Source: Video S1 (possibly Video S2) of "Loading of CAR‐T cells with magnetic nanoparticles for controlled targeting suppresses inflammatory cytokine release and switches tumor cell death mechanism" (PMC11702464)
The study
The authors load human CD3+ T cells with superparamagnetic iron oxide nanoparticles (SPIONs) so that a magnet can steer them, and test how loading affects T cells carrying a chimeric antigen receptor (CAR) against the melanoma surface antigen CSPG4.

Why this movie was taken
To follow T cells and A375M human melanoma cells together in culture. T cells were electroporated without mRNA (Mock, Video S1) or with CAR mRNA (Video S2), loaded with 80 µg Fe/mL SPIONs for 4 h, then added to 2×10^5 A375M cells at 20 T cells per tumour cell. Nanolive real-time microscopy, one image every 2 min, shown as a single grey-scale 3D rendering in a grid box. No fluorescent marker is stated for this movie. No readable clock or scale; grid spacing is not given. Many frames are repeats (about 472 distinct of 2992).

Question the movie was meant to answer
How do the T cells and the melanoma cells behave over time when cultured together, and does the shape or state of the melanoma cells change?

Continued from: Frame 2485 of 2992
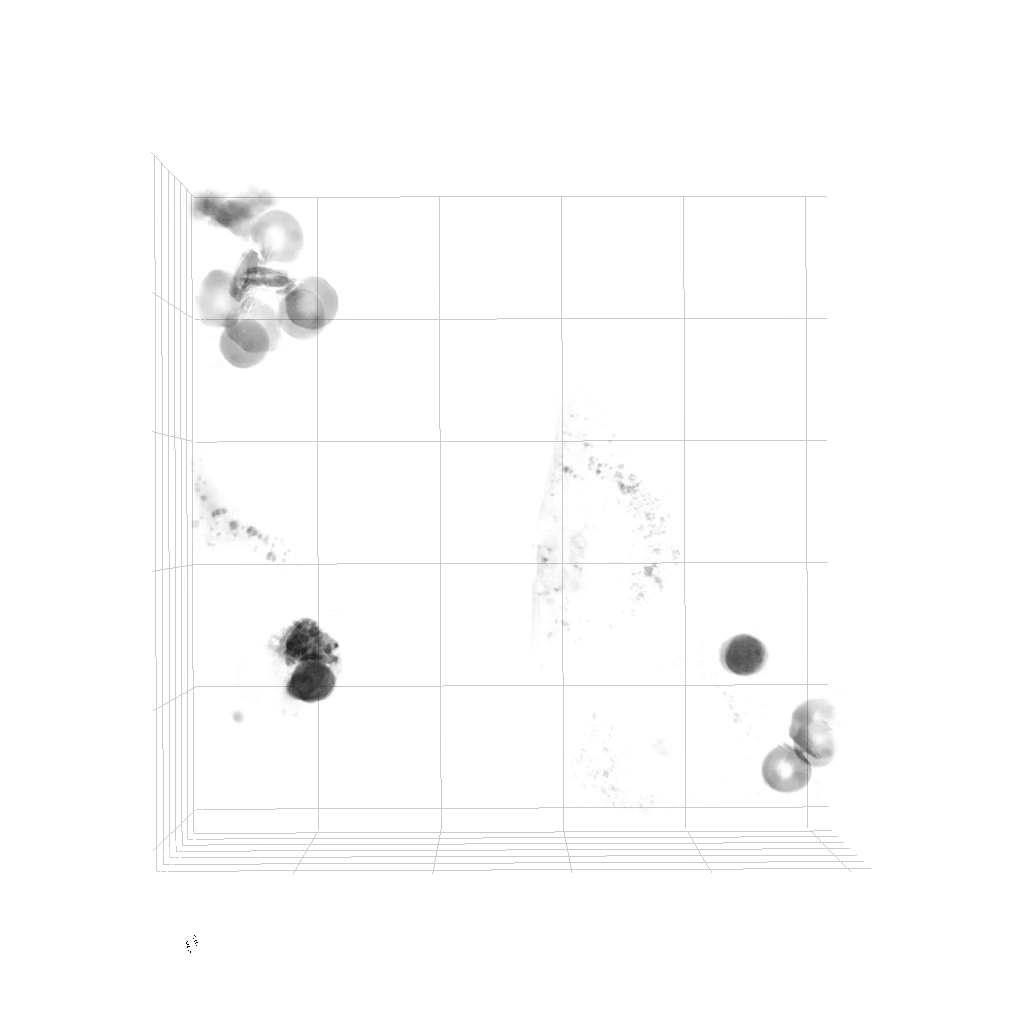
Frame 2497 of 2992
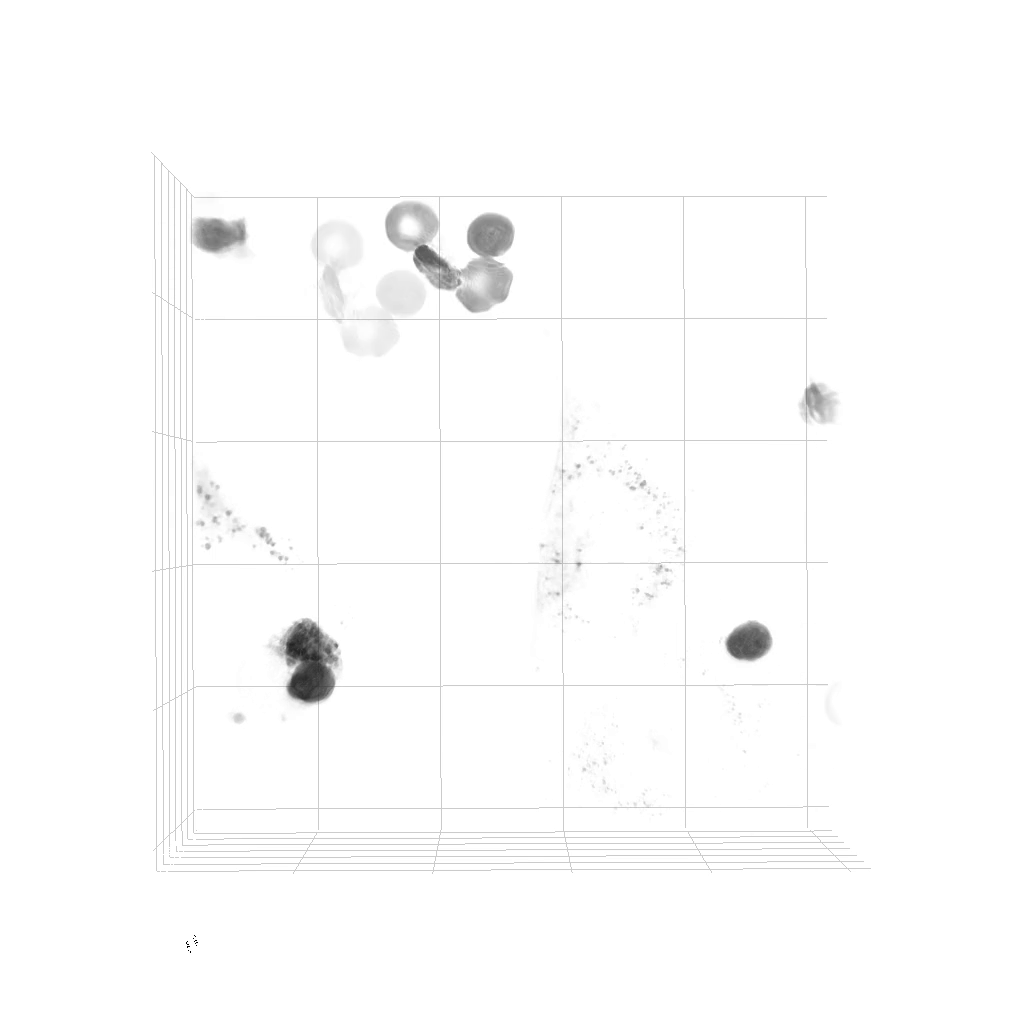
A linked group of four small cells is being carried by fluid flow past the melanoma cells, rather than crawling toward them. In roughly 4 minutes, if repeats are even, the group travelled several cell diameters while keeping the same members and order: a pale-centred round cell, a narrow edge-on one, a polygonal one and a denser round one. The whole group turned slightly, without tails or leading lobes. Two pale-centred cells farther away left the view in broadly the same direction, supporting a shared current. Discs stuck together would fit red blood cells, though the denser round member could be a lymphocyte or a red cell that has become spherical.

A separate dense, round cell, possibly a T cell, only shifted slightly and became oval, so it may be tethered or beginning to polarize.

The central melanoma cell's straight margin and inner pale bodies faded while its granule arc persisted, as in slight flattening. The dying cell is unchanged, and no new injury is evident.

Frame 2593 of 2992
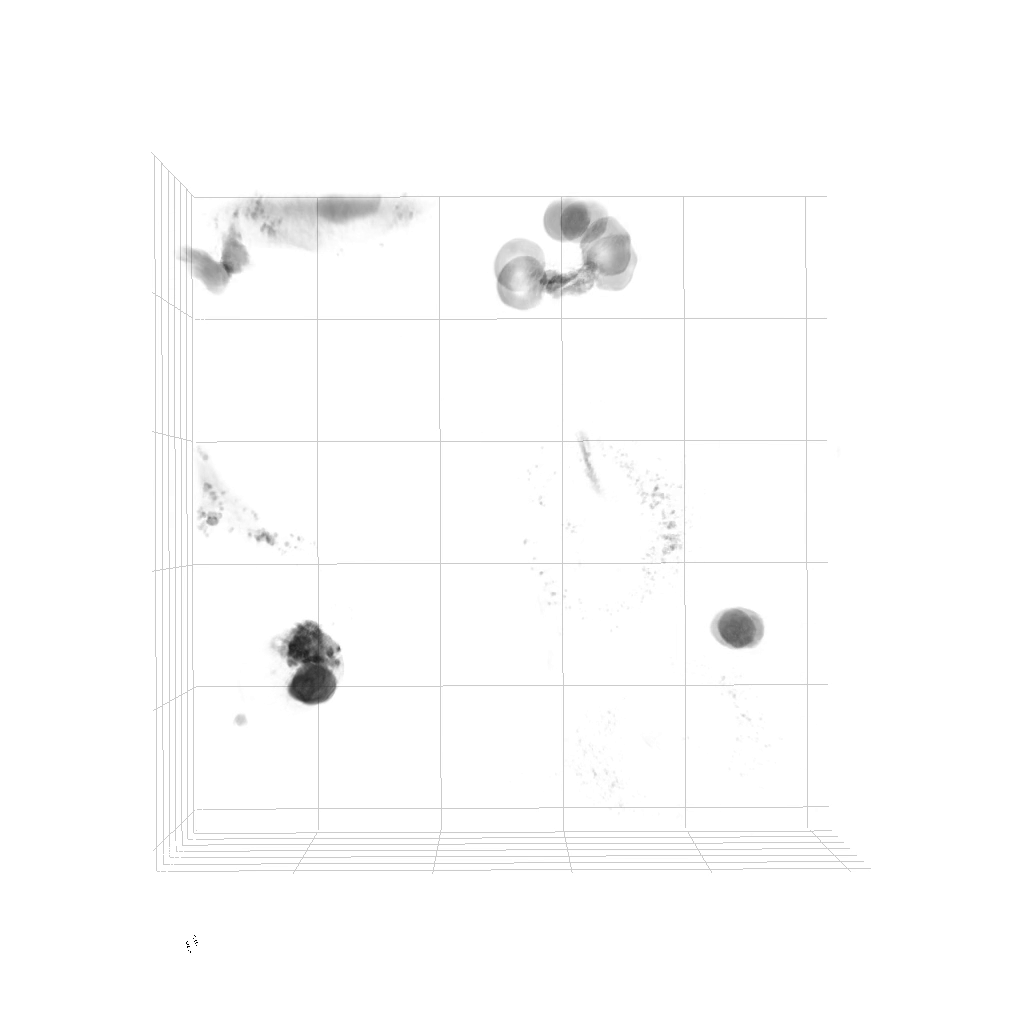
The flat central melanoma cell is reorganizing internally while staying spread. In roughly 30 minutes, if repeats are even, a thin dense rod appeared within its granule arc, then swung from oblique to nearly upright and slid toward one margin. A fold in a rotating or shifting nucleus would fit, as would a ridge of cytoplasm; a very thin cell moving over it is also possible. The straight margin reappeared briefly, then faded as granules became concentrated on the opposite side. No rounding or blebbing followed.

Another large cell, probably melanoma, is coming into view at the edge of the field. Its granules appeared first, then pale cytoplasm with a dense central body, perhaps its nucleus, as expected for a crawling or thickening cell. A lobed, probably T, cell lies beside it, too recently to judge an effect.

The linked group stopped travelling and only jiggled, perhaps caught on a surface. Other small cells passed quickly, including near the unchanged dying cell, so no killing is evident.

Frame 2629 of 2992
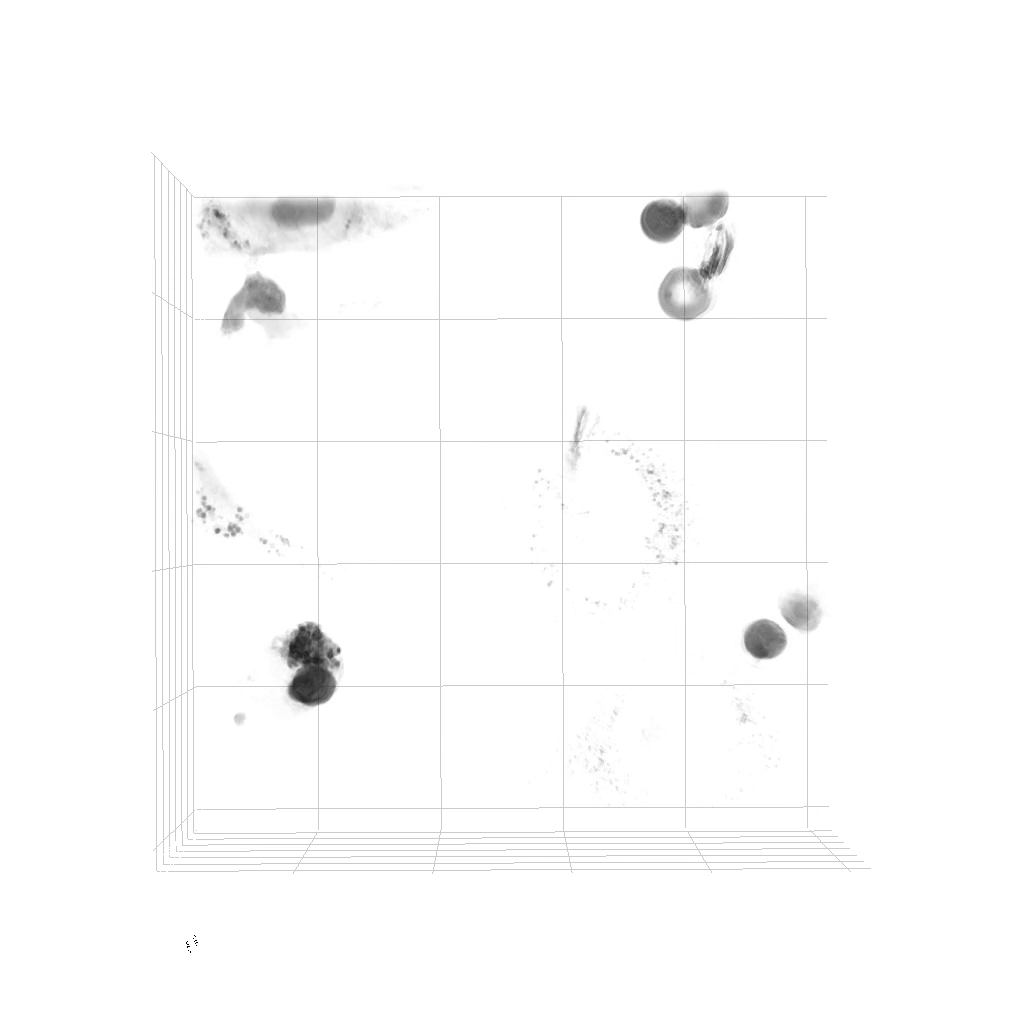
The T cell beside the newly visible large cell probably crawled off it without injuring it. In roughly 11 minutes, if repeats are even, it switched between compact and lobed forms, then appeared clear of the larger cell as a bent body with a thin, pale sheet, perhaps a lamellipodium. The large cell, probably melanoma, kept its broad cytoplasm, granules and dense, nucleus-like body without blebbing, so this looks like scanning.

The central melanoma cell stays spread while its rod keeps turning steadily in one direction, now past upright. Because the rod reaches beyond the granule arc, a ridge or fold near the cell margin now seems likelier than a nuclear fold, though a thin cell lying on top remains possible.

The linked group has not fully stopped, as I suggested: it drifted slowly and pivoted with its links intact, consistent with passive, partly tethered cells. A pale cell has just appeared beside the dense round cell, and the dying cell is unchanged. No killing is evident.

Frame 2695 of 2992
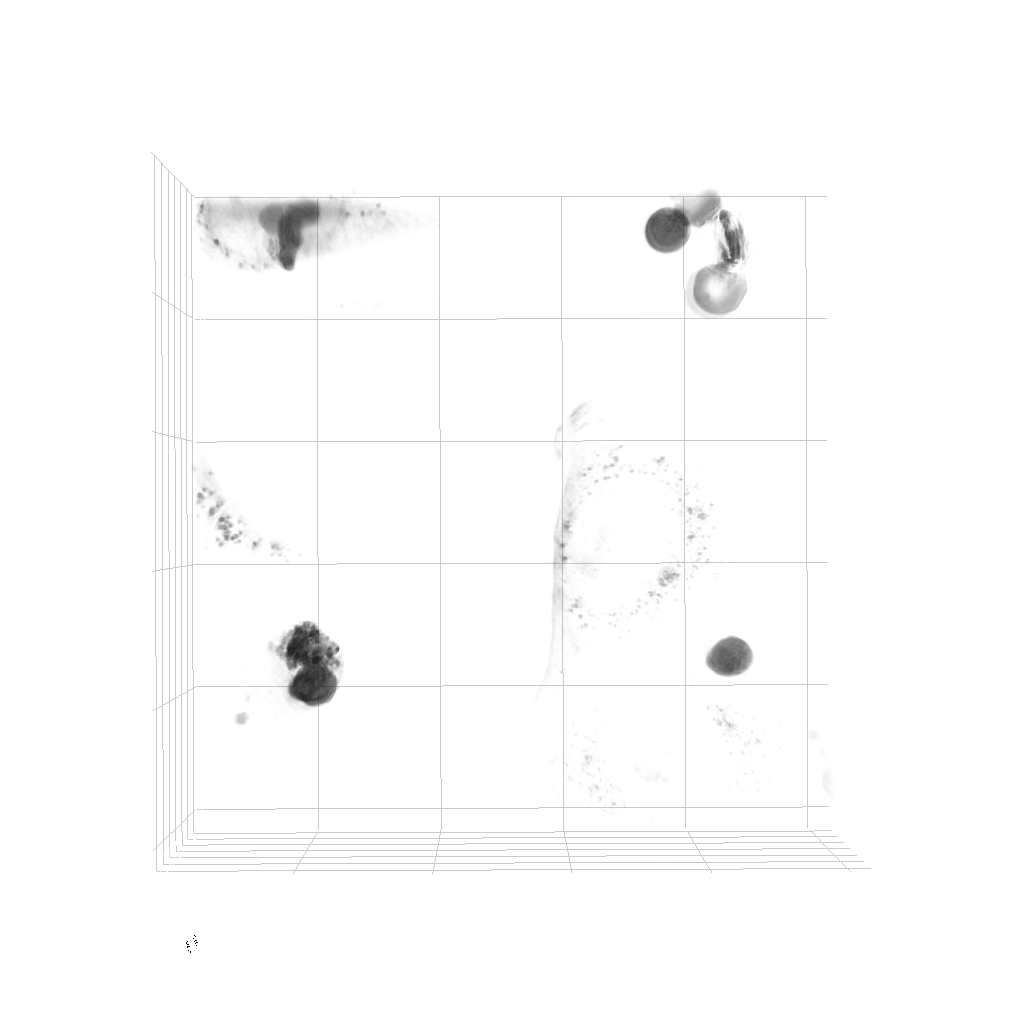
T cells are still crawling over the melanoma cells without visibly injuring them. The pale cell beside the dense round one probably crossed the central melanoma cell's granule arc, becoming beaded and elongated, then passed the flat daughters and reached the edge of view within about 20 minutes, if repeats are even. Paler copies along this path may be blended time points. Another T cell, perhaps the one I said had left the upper large cell, now lies stretched over its dense body, so that departure was temporary or a second cell arrived. No blebbing follows, though this contact is too recent to judge.

The central melanoma cell again thickened along one long margin while its granules drew into a ring around a clear, probably nuclear, area. The rod shortened, bent and now nearly meets that margin, favouring a membrane ridge or fold over a separate cell.

The linked group swung out and back with its order intact, as tethered, passive cells would. The dying cell is unchanged, and Mock versus CAR remains open.

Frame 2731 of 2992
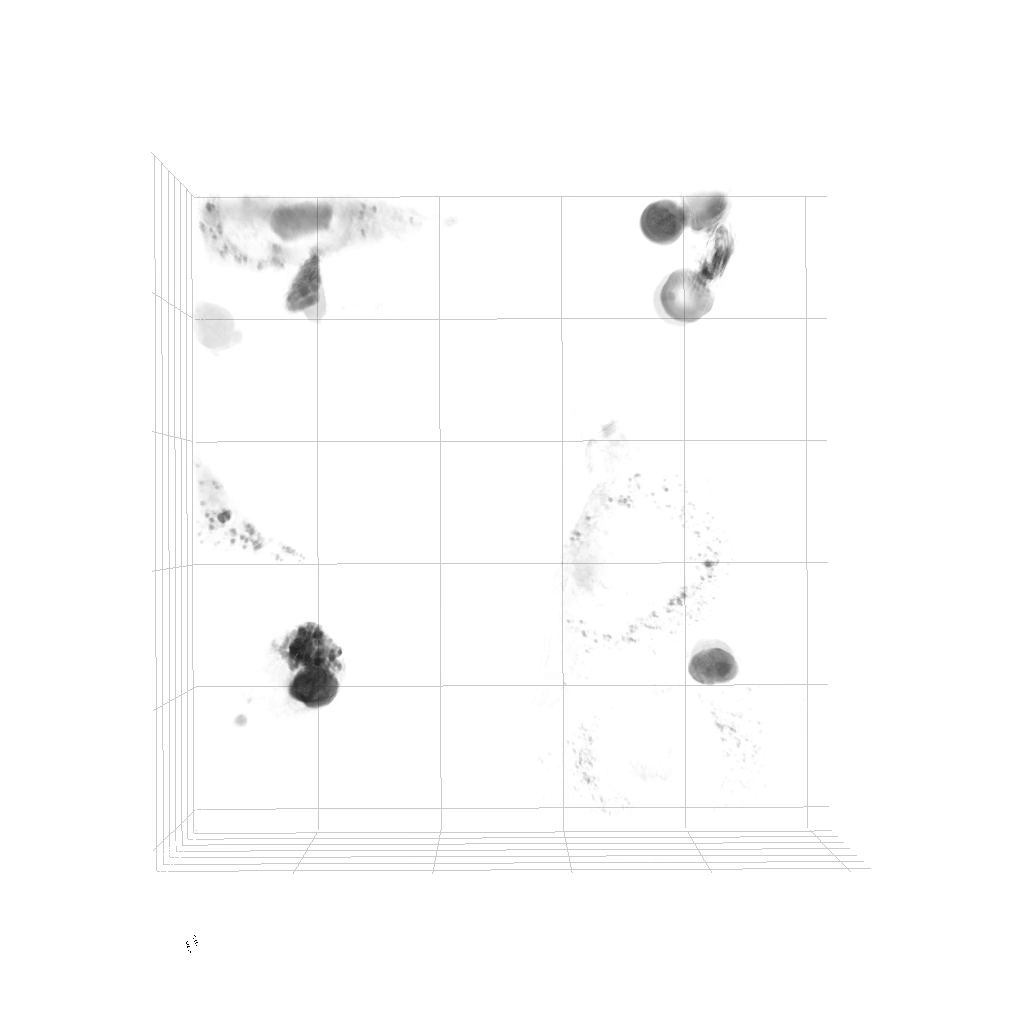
The T cell on the upper large cell has probably crawled off without harming it. In roughly 11 minutes, if repeats are even, it contracted from a stretched form into a compact one, showed a pale extension past the melanoma margin, and compacted again at that edge. It now lies outside as a wedge, its narrow end pointing back like a trailing uropod. Its departure uncovered a smooth, oval body that stayed in place, probably the melanoma nucleus. Cytoplasm and granules persist without blebbing, so this brief contact fits scanning better than a lasting, lethal synapse.

The central melanoma cell relaxed its long margin. The straight edge faded, most clearly along its lower half, while nearby granules moved inward and a diffuse pale patch appeared beside them. Reduced cortical tension or a retracting edge would explain this, with the ring of granules showing that the cell remains spread. The linked group pivoted slightly with its order intact, and the dying cell is unchanged. A faint cell has only just appeared near the upper melanoma cell. Mock versus CAR remains open.

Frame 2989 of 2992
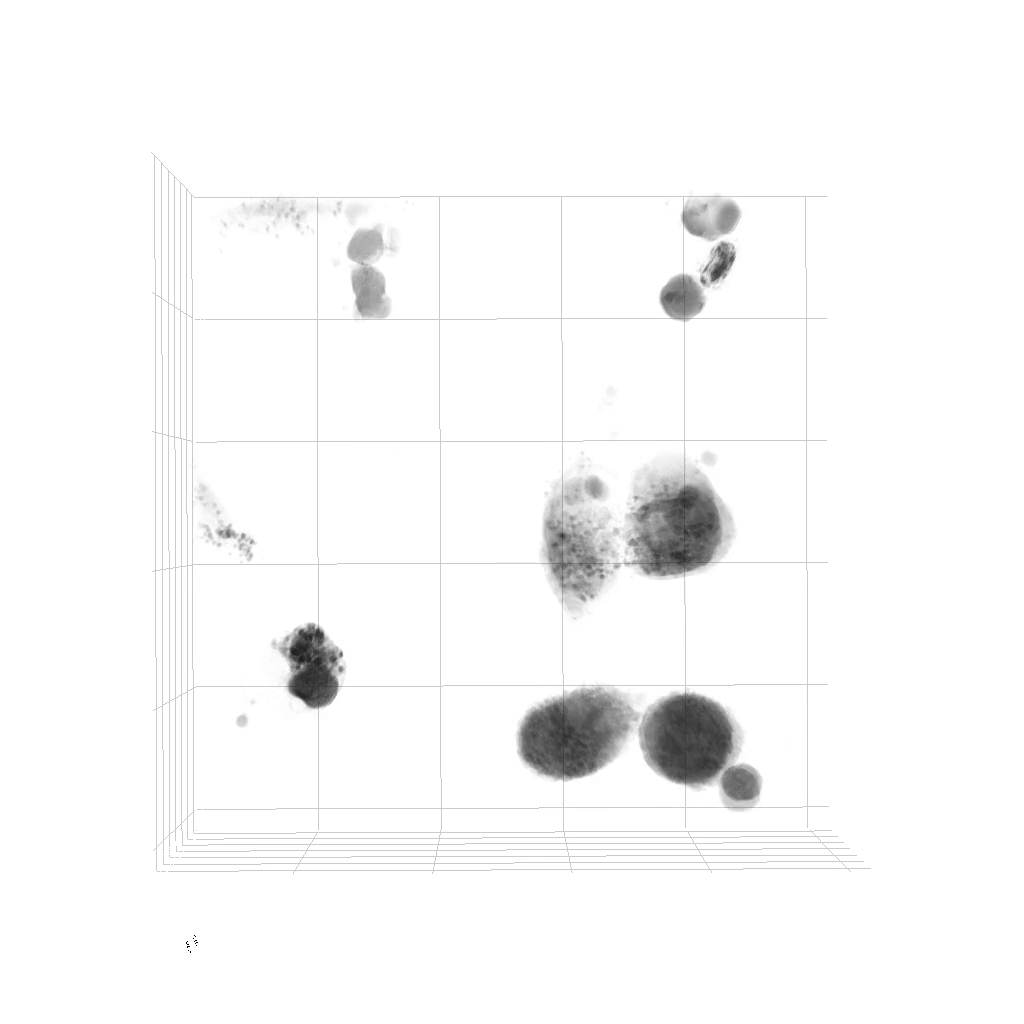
Two neighbouring melanoma cells divided almost together, so the loaded T cells have not stopped proliferation here. If repeats are even, both rounded into spheres with metaphase plates within about 27 minutes; the margin change I called relaxation was perhaps early retraction. The central cell split at about 35 minutes, and late in the interval first one daughter and then the other paled and spread. The lower cell stayed in metaphase longer, elongated at about 47 minutes, then became a chain of blebs from about 50 minutes before forming two smooth, compact daughters by about 70. That recovery suggests unstable actomyosin cortex during cytokinesis, not apoptosis. The near-synchrony is probably chance. The central cell was already a separate flat cell at the last division, and the daughters of that division, whose site the lower cell occupies, would be only about 5 hours old, too young to divide; the lower cell may therefore be another cell that moved in.

The dense round cell, possibly a T cell, sat between the two mitotic cells for over half an hour, then moved beside the lower daughters, without lasting damage to any of them. One pale-centred member of the linked group darkened in place, as a disc becoming spherical would, and the dense member left. The dying cell is unchanged. Continued division despite contacts leans toward Mock, though one field cannot exclude CAR.

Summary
Human T cells scan surfaces by crawling and should stop and kill only when a receptor such as the CAR recognises its target; A375M melanoma cells spread, crawl and round up to divide. Times assume evenly spread repeats, about 16 h in all. Two melanoma cells divided by about 2 h (frame 391), another between 9 and 10.7 h (1699-2041), and two nearly together at the end (2989). Metaphase plates mark these dense spheres as mitotic, and most daughters re-spread into cytoplasm so thin that only granules showed. The two daughters of the second division are the exception. They re-spread, contracted again, were covered by a cluster of small cells and by about 3.6 h had become very dense bodies (763). The same pair then detached, turned ragged and blistered, and never recovered (1135-1627); one later left the field and the other stayed to the end. Lobed, tailed T cells crossed other melanoma cells and left without visible damage. Many rounder small cells drifted passively, some probably red blood cells, and small cells became sparse after the first half.

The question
The movie answers this partly. Probable T cells moved actively and touched melanoma cells. Melanoma cells changed shape mainly through mitosis, re-spreading and crawling (391, 1699-2071, 2989). One sustained, multi-cell contact was followed by death of two daughters (763). T cells touched both before they contracted, so killing is possible, but stress after division that drew T cells in later is not excluded. By contrast, about an hour of contact with probably one T cell did not harm a dividing cell or its daughters (2041). The companion movie looks very different: about ten spread melanoma cells carry persistent T cell clusters from early on, and most become dense balls or vesiculated remains. This file is therefore more likely Mock, Video S1. Mock T cells cause some background lysis of A375M at high ratios (PMC6721485), so the two deaths fit. The inference is not certain, because the two movies differ in rendering and in melanoma density, and few T cells remained here. Nanoparticle effects cannot be judged without unloaded cells.

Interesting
1. Two melanoma daughters died under a cluster of small cells (763), whereas a dividing cell survived about an hour beside one T cell (2041). In other work, melanoma cells often need several T cell hits, less than about 50 minutes apart, to die (PMC8410835). Additive damage could explain the difference, but so could fragility soon after division. I am fairly confident of the deaths, less so of the cause. A calcium reporter for perforin hits and a caspase reporter, with T cell contacts counted per melanoma cell, would test it.

2. Pale-centred cells with narrow side views stacked in chains and drifted linked in a fixed order (1507, 2497), and some appeared to turn into dense spheres in place (2485, 2989). They may be red blood cells contaminating the T cell preparation, some of them sphering, which would lower the true effector ratio and make round cells poor evidence of T cells. I am moderately confident; flattened lymphocytes remain possible. Staining for CD235a and CD3 would decide.

3. One dead cell remained uncleared for about 12 h, carrying for hours a smooth bubble that later faded (1135-2989). This could mean slow leakage in secondary necrosis. I am fairly sure the cell was dying and moderately sure that it is one of the second division's daughters, because it was followed with only short absences at the edge of the field. Annexin V, a membrane-impermeant dye and a caspase reporter would establish the sequence.

